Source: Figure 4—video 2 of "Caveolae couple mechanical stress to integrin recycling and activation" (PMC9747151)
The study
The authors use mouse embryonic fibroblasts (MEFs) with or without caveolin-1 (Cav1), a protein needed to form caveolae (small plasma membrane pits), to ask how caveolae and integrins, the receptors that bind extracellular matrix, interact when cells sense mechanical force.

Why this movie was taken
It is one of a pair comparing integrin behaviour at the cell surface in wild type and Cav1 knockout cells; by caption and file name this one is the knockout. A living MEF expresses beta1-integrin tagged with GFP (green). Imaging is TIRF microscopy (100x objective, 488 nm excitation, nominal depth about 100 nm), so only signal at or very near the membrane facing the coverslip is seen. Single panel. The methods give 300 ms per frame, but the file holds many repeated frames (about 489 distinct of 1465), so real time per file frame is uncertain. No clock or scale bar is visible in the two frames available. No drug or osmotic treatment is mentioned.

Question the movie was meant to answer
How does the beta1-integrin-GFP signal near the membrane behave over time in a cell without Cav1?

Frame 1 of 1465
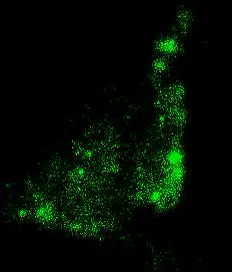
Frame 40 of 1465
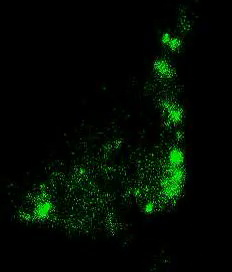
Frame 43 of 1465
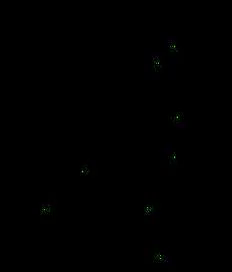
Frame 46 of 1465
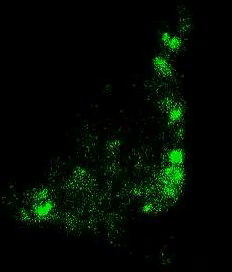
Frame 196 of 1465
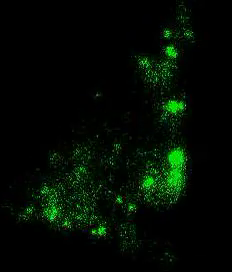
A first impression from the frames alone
The faint interior spots, not the bright margin clusters, may be the cell's longest-lived integrin sites. Allowing for the common jumps at 493 and 979, a small spot recurs close to one interior site in all three recordings (for example 1, 126, 335, 493, 753, 921, 1172, 1339). A second recurs from about 84 to 1465. Both dim or vanish and then return while most bright margin patches split, move or disappear. My notes treated these as separate short-lived spots, so I probably undercounted their persistence. Both jump with the cell at the joins, so they are not camera defects. Known β1 structures with lasting sites include fibrillar adhesions and flat clathrin lattices; a reused docking site is also possible. Recurrence at a site does not prove that it is the same object.

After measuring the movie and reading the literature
Faint integrin spot lasts the whole movie
In one mouse fibroblast lacking caveolin-1, one small interior spot of beta1-integrin can be followed from the first to the last frame and a second fades and returns near one place, but the movie lasts under about three minutes and does not show that interior spots in general outlive those at the cell edge.

What fails comes first. The finding sets lasting interior spots against short-lived margin clusters. That contrast rests on a single object: of the spots present at the start, 1 of 14 interior and 0 of 15 margin spots keep their place throughout. As a group, dim interior tracks are shorter than bright margin tracks (medians 22 and 54 kept frames). The main wild type movie shows no interior advantage either (1 of 32 against 1 of 26). The tests that would identify the spots, a second marker or surface-only label, cannot be run, and there is no second knockout movie.

What stands is narrower. In 1 of 1 knockout cell, one small interior spot, S1, is linked through all 489 kept frames, across crop shifts at two joins. Of 261 independent random starts with the same tracker, none matched it. It dims but never vanishes. A second, S2, disappears at 979-1075 and returns at the same place. None of the 261 starts matched its occupancy while staying as local, although 27% matched occupancy alone. A change of black level at the join may exaggerate its loss. The two spots approach each other by about 12 px, so they are not a pair of fixed marks.

The duration is modest. Panels in the paper match this file at 30 frames per printed second, so the movie lasts about 49 s, or about 147 s at the stated exposure. Many ordinary adhesions and docked endosomes last that long (established knowledge).

The best guess is a vesicle or endosome held near the membrane. S1 makes a 4 px shift of its own in about 15 kept frames while its surroundings hardly move, and the spots' brightness does not vary together consistently. Against this, no carrier is seen before S2 returns, a dim S2 preceded the mobile spot that approached it early on, and kymographs resolve no transport along the late line. A small adhesion remains a fair rival. A clathrin lattice is less likely, as those carry another integrin and are opposed by active alpha5beta1.

The paper calls these structures vesicles, stresses their fast turnover and plots integrated density, not single-spot lifetimes. Its panels follow other spots and cross the unmarked 979 join between A4 and A5. Nearest in the literature, beta1 vesicle delivery near focal adhesions is known (PMC5603536). What is left is one lasting spot and one that fades and returns, in one cell: seen, but unexplained in cause and probably ordinary.

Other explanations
1. Small matrix-bound adhesion, nascent or fibrillar (about 22%). For: continuous S1; 1-2.5 minutes is an ordinary adhesion lifetime (established knowledge). Against: S1's own quick shift, round shape with FWHM 4-6 px, S2 flicker.
2. Flat clathrin lattice or reticular adhesion (about 8%). For: small and lasting. Against: these carry alphaVbeta5 and are opposed by active alpha5beta1; the spots converge.
3. Unrelated spots passing or reappearing at S2 (about 12% for S2, under 3% for S1). For: S2 gap of about 33 kept frames, crowded detections (53 per frame), 27% of random starts matching simple occupancy. Against: 0 of 261 when position is also required.
4. Membrane height or ruffle change (about 5%). Cannot be tested without a membrane marker.
5. Camera defect or coverslip dirt (under 3%): excluded for both together by the 12 px convergence.
6. Display scaling and clipping: likely contributes to the size of the S2 loss after 979, cannot create the compact tracked spots.

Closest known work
Nearest opened: PMC5603536, beta1 vesicles under TIRF in fibroblasts and HeLa, fusing preferentially near focal adhesions, with labelled internalised beta1 in moving vesicle-like structures. Same: beta1 carriers near the ventral membrane. Differs: pH-sensitive surface tag, no caveolin loss; in the passages read, no lasting interior site.
PMC9747151 (source, opened): same movie, calls the spots vesicles and stresses fast turnover.
PMC10225744 (opened): long-lived clathrin lattices with alphaVbeta5, opposed by active alpha5beta1. Differs: integrin and marker.
PMC10920918 (opened): alphaVbeta5 scaffolds stable for over 3 h while clathrin comes and goes. Differs: integrin and time scale.
PMC7328166, PMC10200693: search listings only, not opened.
Left as new: only that one spot (S1), possibly two, lasts through this single knockout movie.

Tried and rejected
Rule that interior spots outlive margin patches: not supported (1/14 against 0/15; medians 22 against 54; WT 1/32 against 1/26). Crowding breaks margin tracks, so comparisons are imperfect both ways.
My first aperture null was unfair to random sites (no peak search); replaced by a check.
My first timing (about 51 s per segment) was wrong; panel matching gives 49 s for the whole file by the printed clock. It is also unsettled whether the three segments are separate recordings or one with changed crop and contrast.
Focus flicker shared by both spots: not consistent. Camera marks: rejected. S1 swapping to a neighbour: close-ups show one compact spot shifting, but identity cannot be proved. Seeded occupancy without drift gave only 0.3-0.6, because the spots drift up to 10 px. Carrier before the S2 return: none seen. Transport along the late line: unresolved.
Not possible here: clathrin, tensin, paxillin or Rab co-imaging; a second KO cell.

